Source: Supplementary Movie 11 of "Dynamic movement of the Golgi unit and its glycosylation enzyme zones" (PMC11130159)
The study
The authors tag glycosylation enzymes at their own gene loci by CRISPR/Cas9 knockin, so that they are made at endogenous levels, and use super-resolution microscopy to ask where the enzymes sit in the Golgi of cultured human cells and how they behave.

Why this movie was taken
It is one of a set of live recordings, each following a different enzyme. A living Caco2 cell carries Halo-tagged NDST1 (magenta), an enzyme acting late in heparan sulphate synthesis, and expresses mNeonGreen-golgin-84 (green), a Golgi protein used as the reference marker for the Golgi rim. No drug treatment is mentioned. Single panel: a 3D reconstruction from SCLIM, a fast spinning-disk super-resolution microscope, with x and y axes drawn. The printed clock runs from 0 to 3 min; companion movies were taken at 3 s per volume, which fits this one. Playback is 15x real time. One grid square is 2.92 µm. The opening frame has overlaid title text.

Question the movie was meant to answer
How is NDST1 distributed relative to golgin-84, and does this change over time?

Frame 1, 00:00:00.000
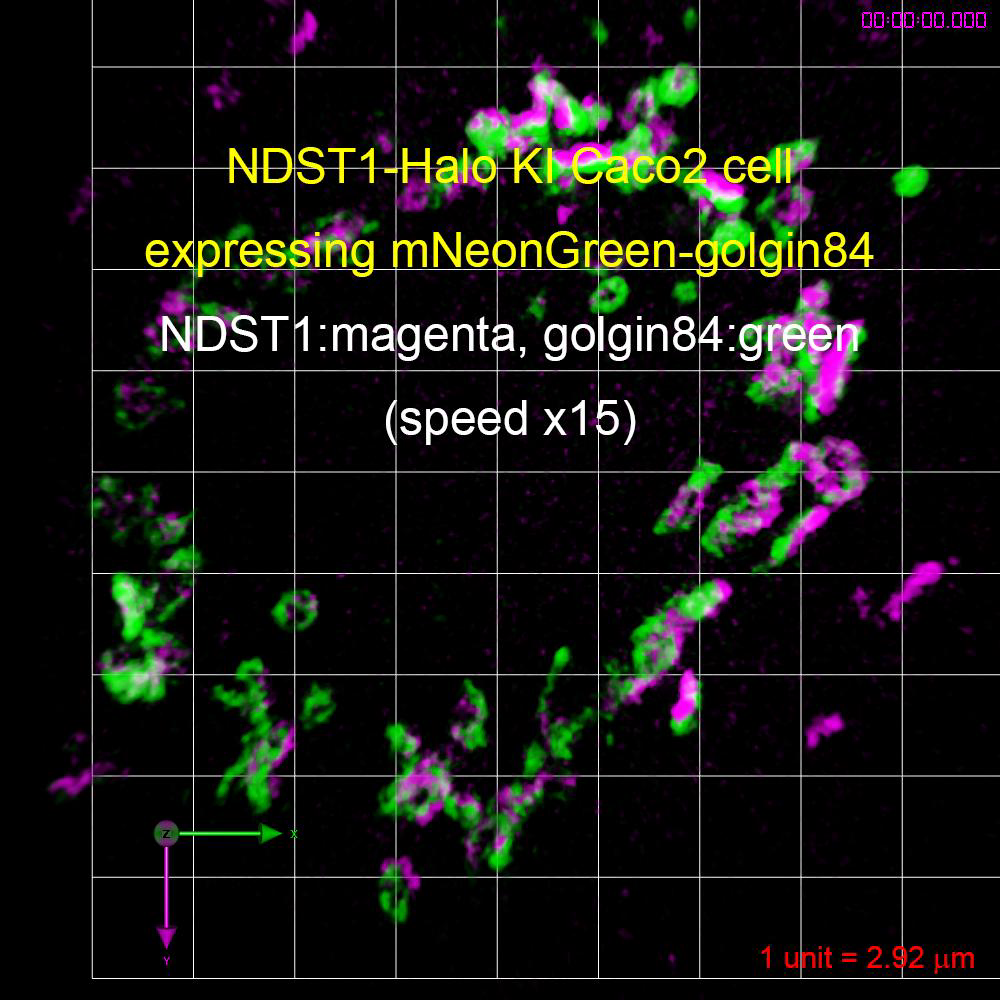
The Golgi of this Caco2 cell is a set of stacked membrane cisternae that modify cargo as it passes from the cis to the trans side. NDST1, a membrane-anchored enzyme, replaces acetyl groups with sulphate on growing heparan sulphate chains, preparing them for further modification. Golgin-84 is a coiled-coil tether anchored in cisternal rims, where it is thought to capture vesicles. Because NDST1 is tagged at its own locus, its position should reflect endogenous levels. The recording asks whether it shares the golgin-84 rim or occupies a separate zone, and whether that arrangement holds over minutes.

At the start, the Golgi is divided into many units arranged in an arc roughly 20 µm across, probably around the nucleus, which is unlabelled. Several units seen face-on form golgin-84 rings about 1 µm wide, as expected of a rim marker. NDST1 is uneven: in some units it forms patches and a mesh within or along the golgin-84 outline, while in others, probably seen edge-on, it forms a band beside golgin-84 with a narrow overlap. That offset suggests different cisternae or zones of one stack. Some rings carry little NDST1. Outlying NDST1 structures without golgin-84 may belong to neighbouring knock-in cells not expressing the marker.

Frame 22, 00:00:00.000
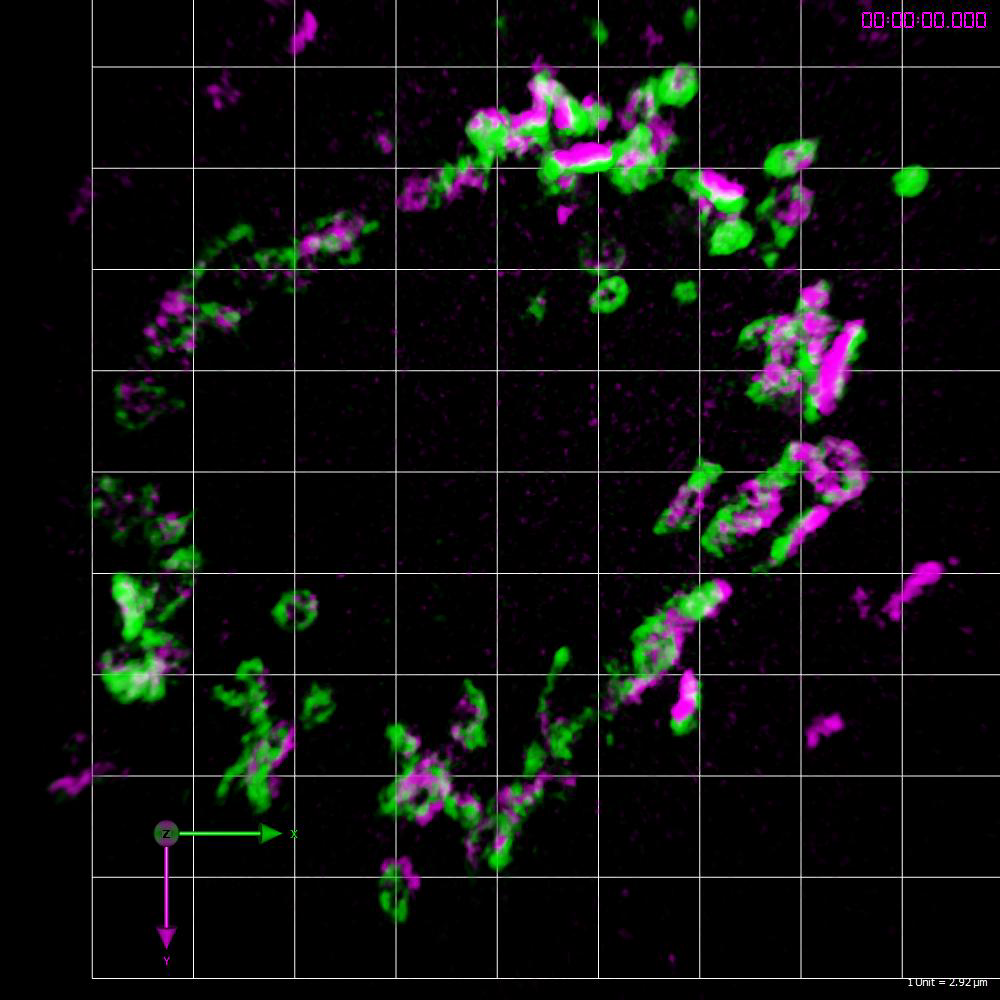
No time has passed, so the Golgi has not changed; the title has cleared and more of the same moment is visible. The Golgi units now form a broken ring rather than just an arc, surrounding a region nearly free of both markers that probably holds the nucleus.

The newly exposed units strengthen the case for zones within a stack. In one, NDST1 forms a compact plate almost 2 µm long, with golgin-84 along its inner side and only a thin seam of overlap, as expected if a stack is seen edge-on and the two proteins occupy different cisternae or different parts of them. In the chain of units beside it, NDST1 instead forms patches interleaved with golgin-84, probably because those units are tilted or more face-on. A small golgin-84 ring with little NDST1 lies next to a fainter ring carrying both, so the NDST1-to-golgin-84 ratio differs between neighbouring units. Whether these patterns persist cannot yet be judged.

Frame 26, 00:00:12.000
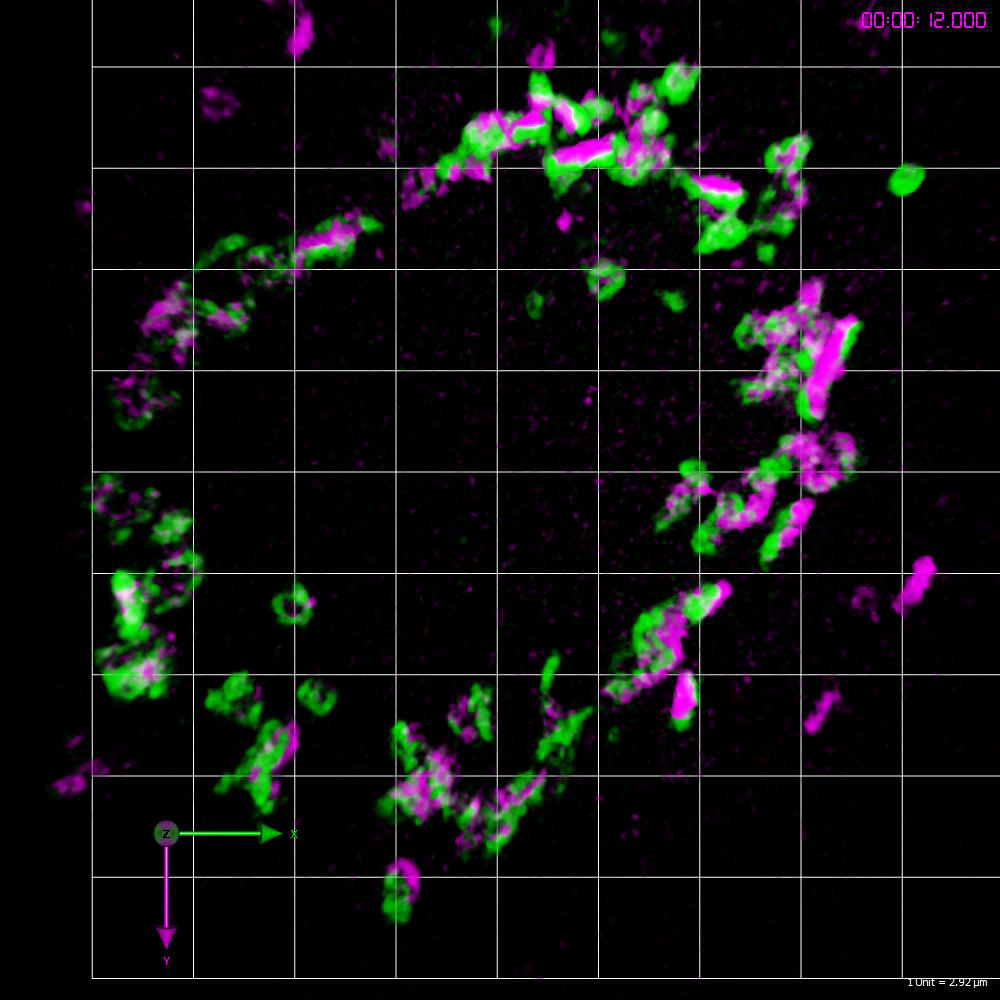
Over 12 s the Golgi units jostle, tilt and change outline, but the large edge-on stacks keep NDST1 and golgin-84 in separate zones. The NDST1 plate in the upper arc still has golgin-84 along its nucleus-facing side, with the same thin overlap, so this arrangement outlasts the local movement. Elsewhere the NDST1 mesh changes between volumes; in a unit on the outer flank it gathers into a band with golgin-84 beside it, probably because that stack is turning edge-on. This fits the earlier idea that mixed and layered patterns are partly different views of one organisation.

The small golgin-84 ring inside the arc moves toward its fainter neighbour, which is no longer distinct within a few seconds, leaving one ring carrying NDST1 patches. They may have fused, or simply overlapped along the viewing axis. Two units on the upper outer flank also close their gap, with the same ambiguity. The isolated golgin-84 oval still lacks NDST1.

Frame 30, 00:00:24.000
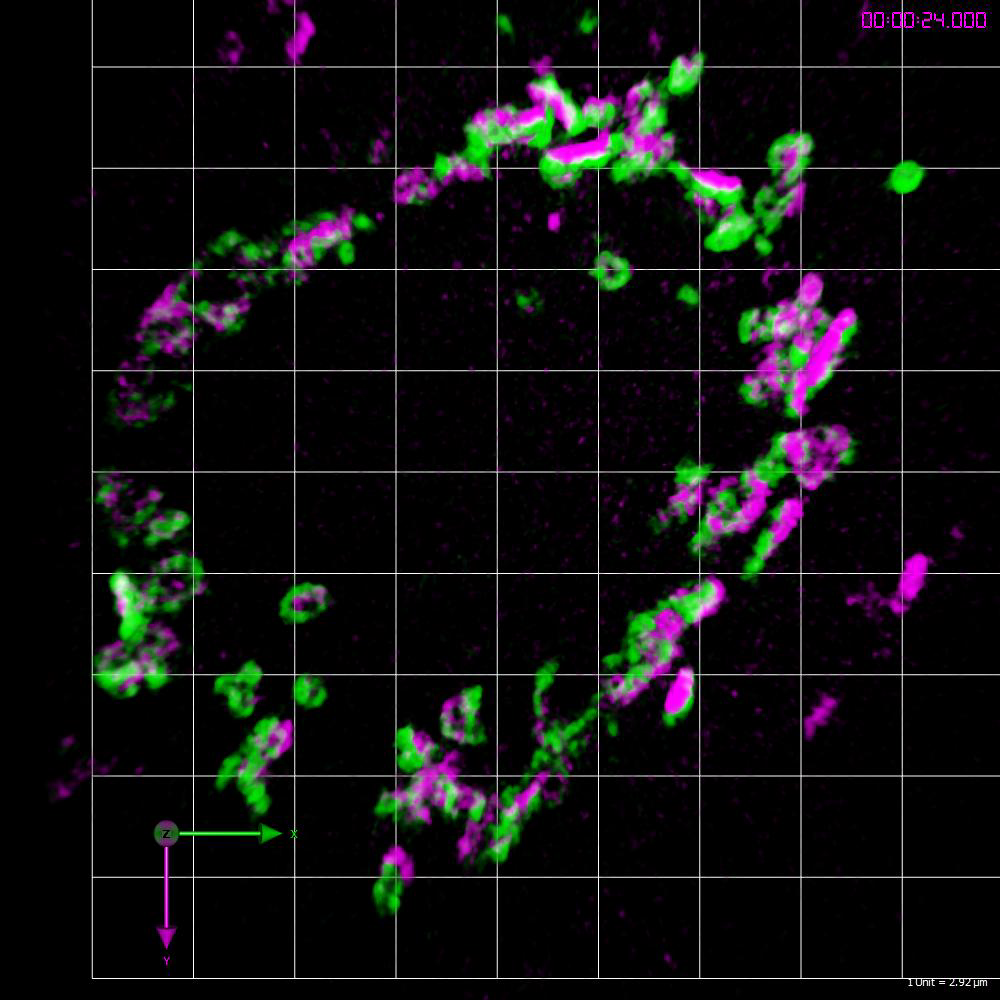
The stacks hold their two-zone organisation for another 12 s while they tilt and shift by a fraction of a micrometre. The edge-on plates in the upper arc keep golgin-84 on their nucleus-facing side, whereas the long NDST1 plate on the opposite flank from the axes now shows its golgin-84 seam mainly on the outer side. At 0:12 golgin-84 also flanked one end of its inner side, so the seam probably came fully into view as the stack turned. The order of the zones is therefore not set by the direction of the nucleus, and neighbouring stacks probably face different ways.

The small ring inside the arc stays nearly round, about 1.2 µm across, with NDST1 patches inside its golgin-84 outline. A second small ring, just inside the flank nearest the axes, also begins to show NDST1 within it. Both fit an enzyme lying inward of the rim, as for Golgi enzymes inside giantin rings in HeLa mini-stacks (PMC6294550), though a tilted stack could look the same. In the larger face-on unit below the long plate, the NDST1 mesh opens a gap and partly fills it within seconds, so fine patches shift faster than the overall arrangement, through membrane rearrangement, tilt or noise. The isolated golgin-84 oval still lacks NDST1.

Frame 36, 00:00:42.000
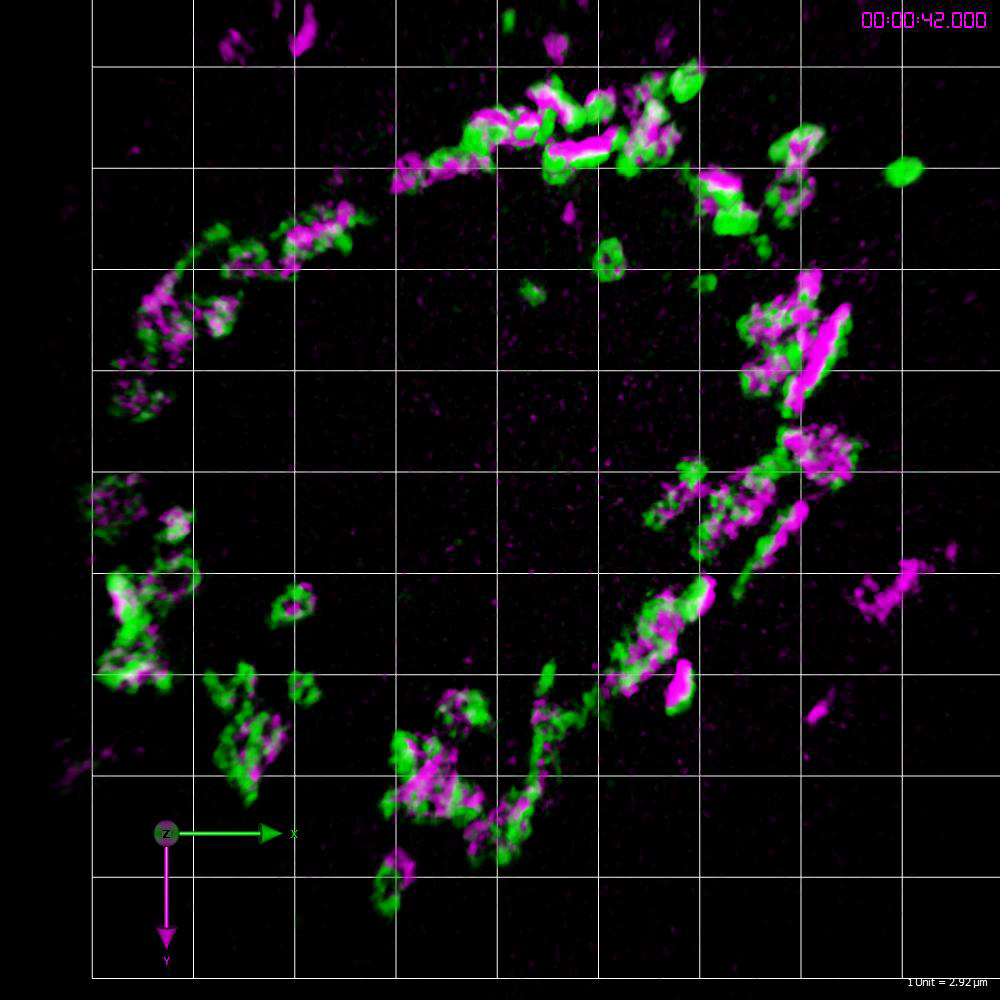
The Golgi keeps its two-zone organisation through another 18 s, even as individual stacks change pose. The upper-arc plate and the long NDST1 plate each hold NDST1 in a band with golgin-84 on the same side as before, so the enzyme is not drifting into the golgin-84 zone on this timescale. The shorter plate further along the arc also keeps its band and seam, though its edge frays at 0:42. Small NDST1 patches lie on the far side of its golgin-84 layer as well, so this unit is not a simple pair of layers. A narrow unit on the lower opposite flank widens into a golgin-84-lined mesh about 2 µm across with NDST1 patches, probably tilting toward a face-on view.

The small ring inside the arc stretches into an oval by 0:33 and is nearly round again by 0:39, so it wobbles rather than deforms lastingly. The second small ring, near the flank closest to the axes, now holds NDST1 at its centre. A persistent NDST1 spot without golgin-84, near the first ring, shifts by about half a micrometre; it could be a carrier or a small Golgi fragment. Outside the Golgi ring, an NDST1-only band spreads into a curved ribbon with a separate bead beyond its end, perhaps a neighbouring cell's stack turning. The isolated golgin-84 oval still lacks NDST1.

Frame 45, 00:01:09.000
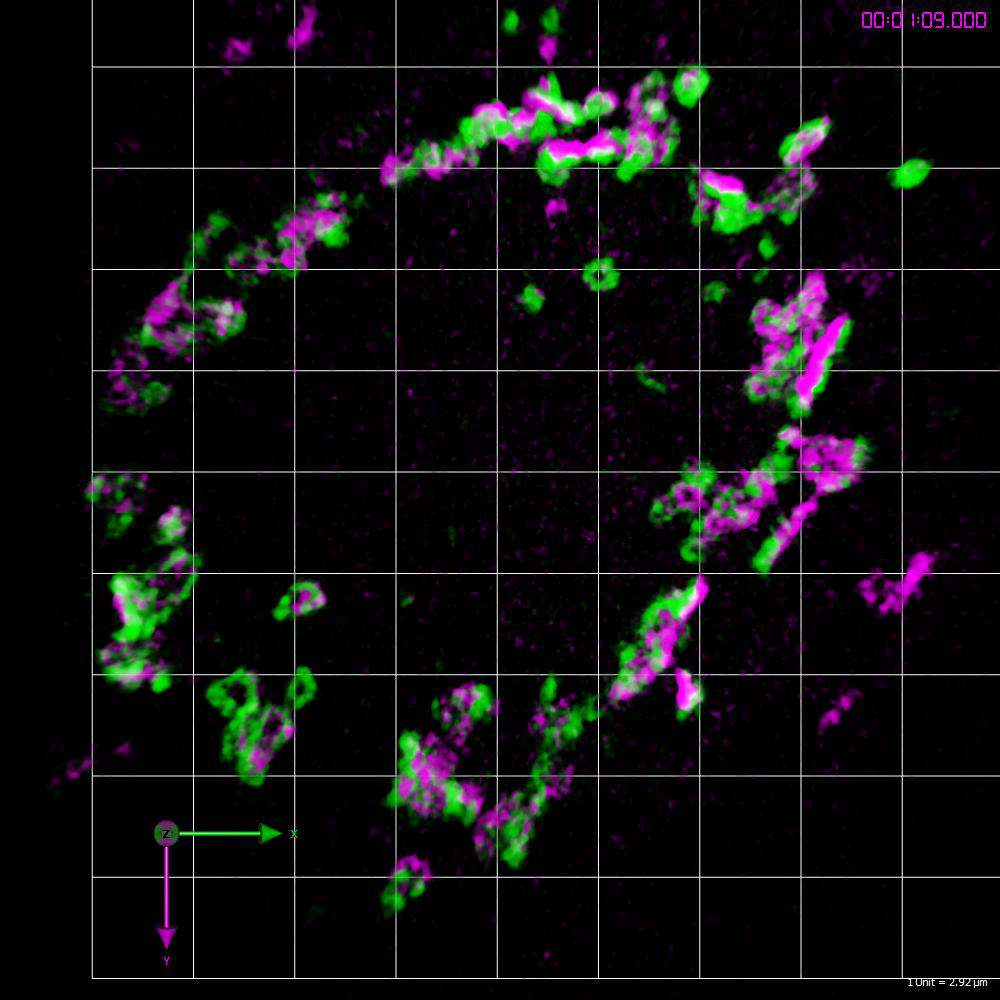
The Golgi now appears to shed a small golgin-84-rich carrier while its large stacks keep their layout. The small ring inside the arc sends a golgin-84 tail toward the cell interior, about 0.8 µm long at 1:03 and 1.1 µm at 1:06. By 1:09 the ring is round again, and a thin golgin-84 tubule of about the same length, with little detectable NDST1, lies about 3.3 µm from the ring's centre on that side. The matching length and direction favour detachment, followed by travel at roughly 0.6 µm/s, a speed compatible with microtubule motors. The break itself falls between volumes, so the tubule could still have come from elsewhere. Losing rim membrane without NDST1 would fit the enzyme being held in the cisterna.

The edge-on plates still keep NDST1 and golgin-84 on their established sides. On the lower flank opposite the long plate, two golgin-84 outlines resolve into clearer rings with little NDST1, beside a larger unit that contains it, probably through tilting. The isolated oval still lacks NDST1.

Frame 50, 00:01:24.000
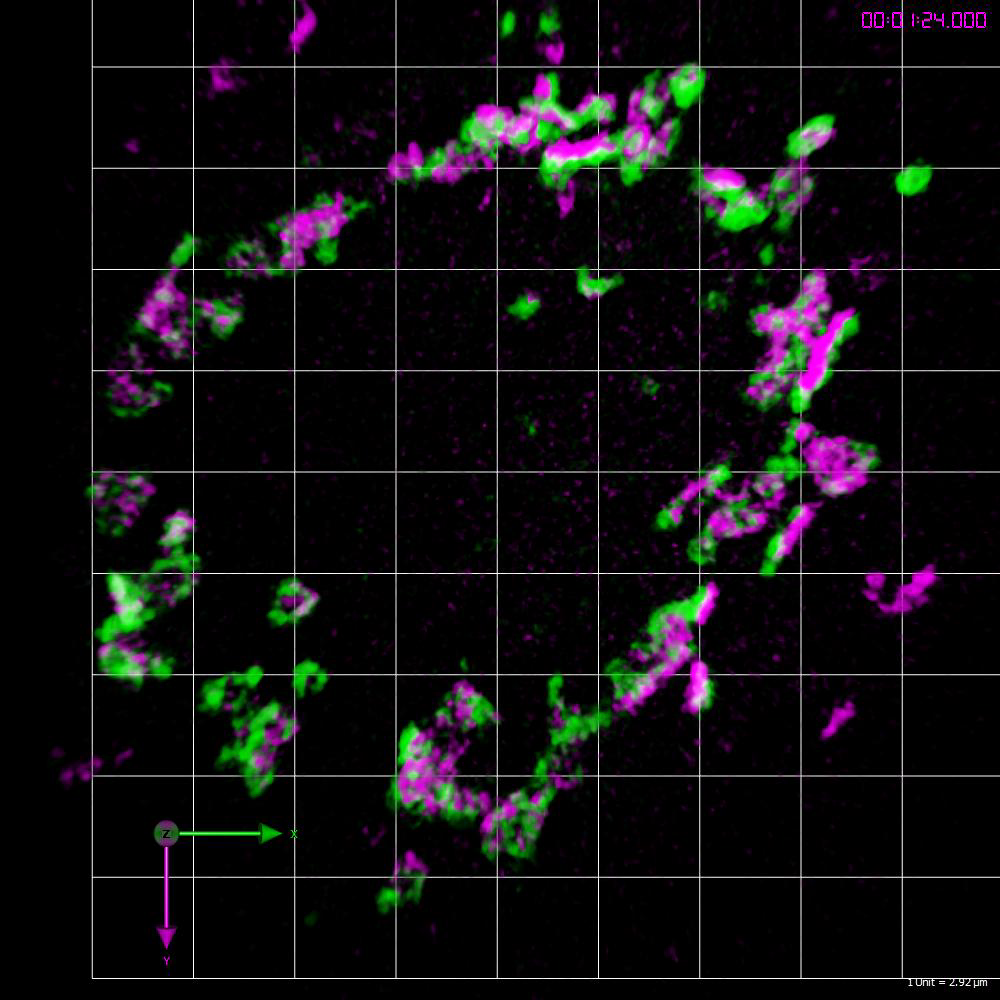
The Golgi stacks keep reorienting. On the nucleus-facing side of the flank, below the long plate, a patchy, ring-like unit narrows within the last few seconds into a band about 2.5 µm long. NDST1 runs along its middle, while golgin-84 is strongest toward both ends. A cisterna seen edge-on could look like this if the enzyme occupies its interior and golgin-84 its rim. However, golgin-84 was already concentrated in a separate lump at the outer end of this unit, so the band may be two neighbouring units lined up. The small ring inside the arc collapses into a golgin-84 crescent with an NDST1 patch on one side, probably by tipping over.

The thin golgin-84 tubule is replaced at 1:12 by two golgin-84 spots about 1.6 µm apart, as if it had split, though that is not resolved. One is last seen at 1:18. The other stays within about 0.4 µm of the same place until 1:24, with no detectable NDST1, so a carrier that arrived quickly may have docked or stalled. The long and upper-arc plates keep their zones, and the isolated oval still lacks NDST1.

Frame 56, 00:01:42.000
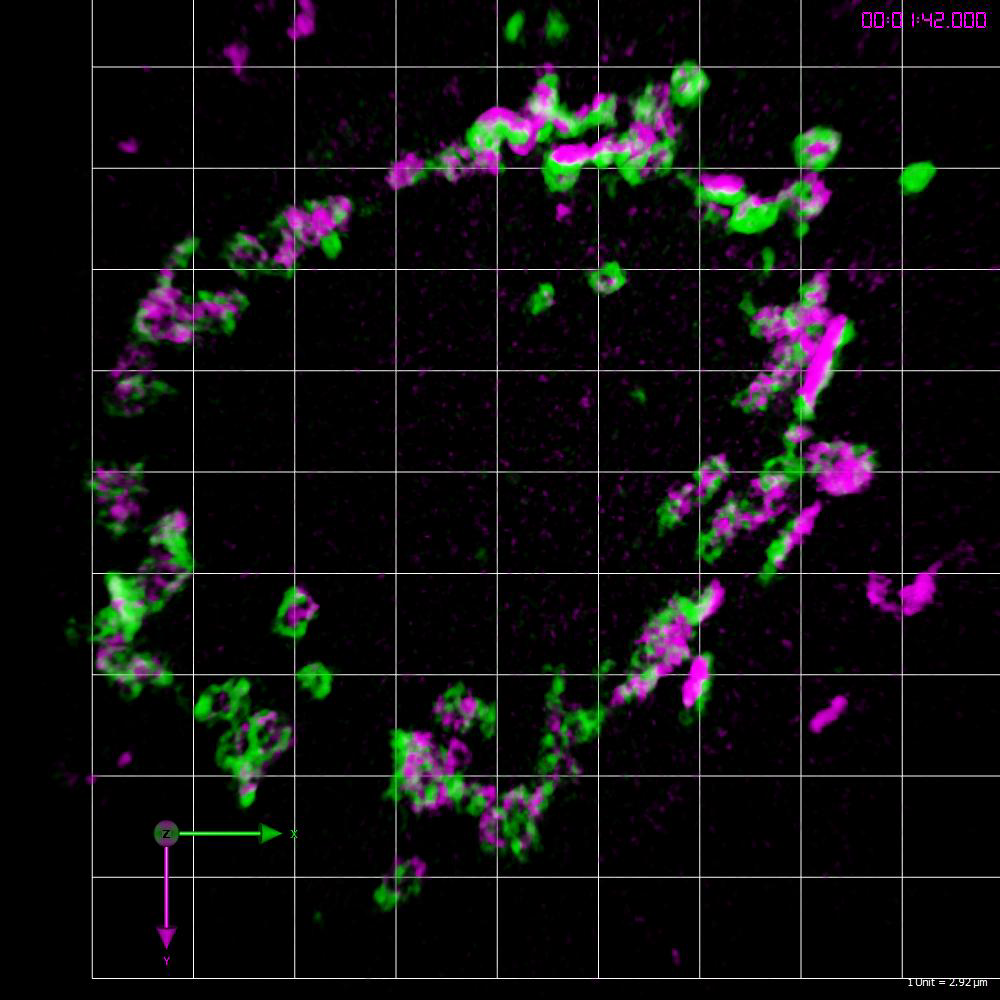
The Golgi stacks tip back and forth, and this interval supports reading many of their shape changes as reorientation. The small ring inside the arc, a golgin-84 crescent at 1:24, reopens as a round ring by about 1:36, still with little NDST1. The band below the long plate also broadens into a patchy mesh, but its outer end now opens into a small golgin-84 ring-like outline of its own, so it is probably two adjacent units. On the upper outer flank, a narrow oval rounds out to show NDST1 enclosed by golgin-84, again placing the enzyme inward of the rim. The long and upper-arc plates keep their zones, and by 1:42 NDST1 from the upper-arc plate reaches toward the patchy unit beside it.

Outside the Golgi ring, the NDST1-only ribbon sends out a thin, beaded extension from about 1:27. It is roughly 2 µm long by 1:33, reaches the edge of the recorded field and is faint by 1:42. It is probably a membrane tubule, perhaps pulled along a microtubule. If so, NDST1 is not strictly confined to flat cisternae, although this may be a neighbouring cell and the extension's cargo and destination are unknown. The golgin-84 spot in the interior barely moves, so it does not look like a fast carrier.

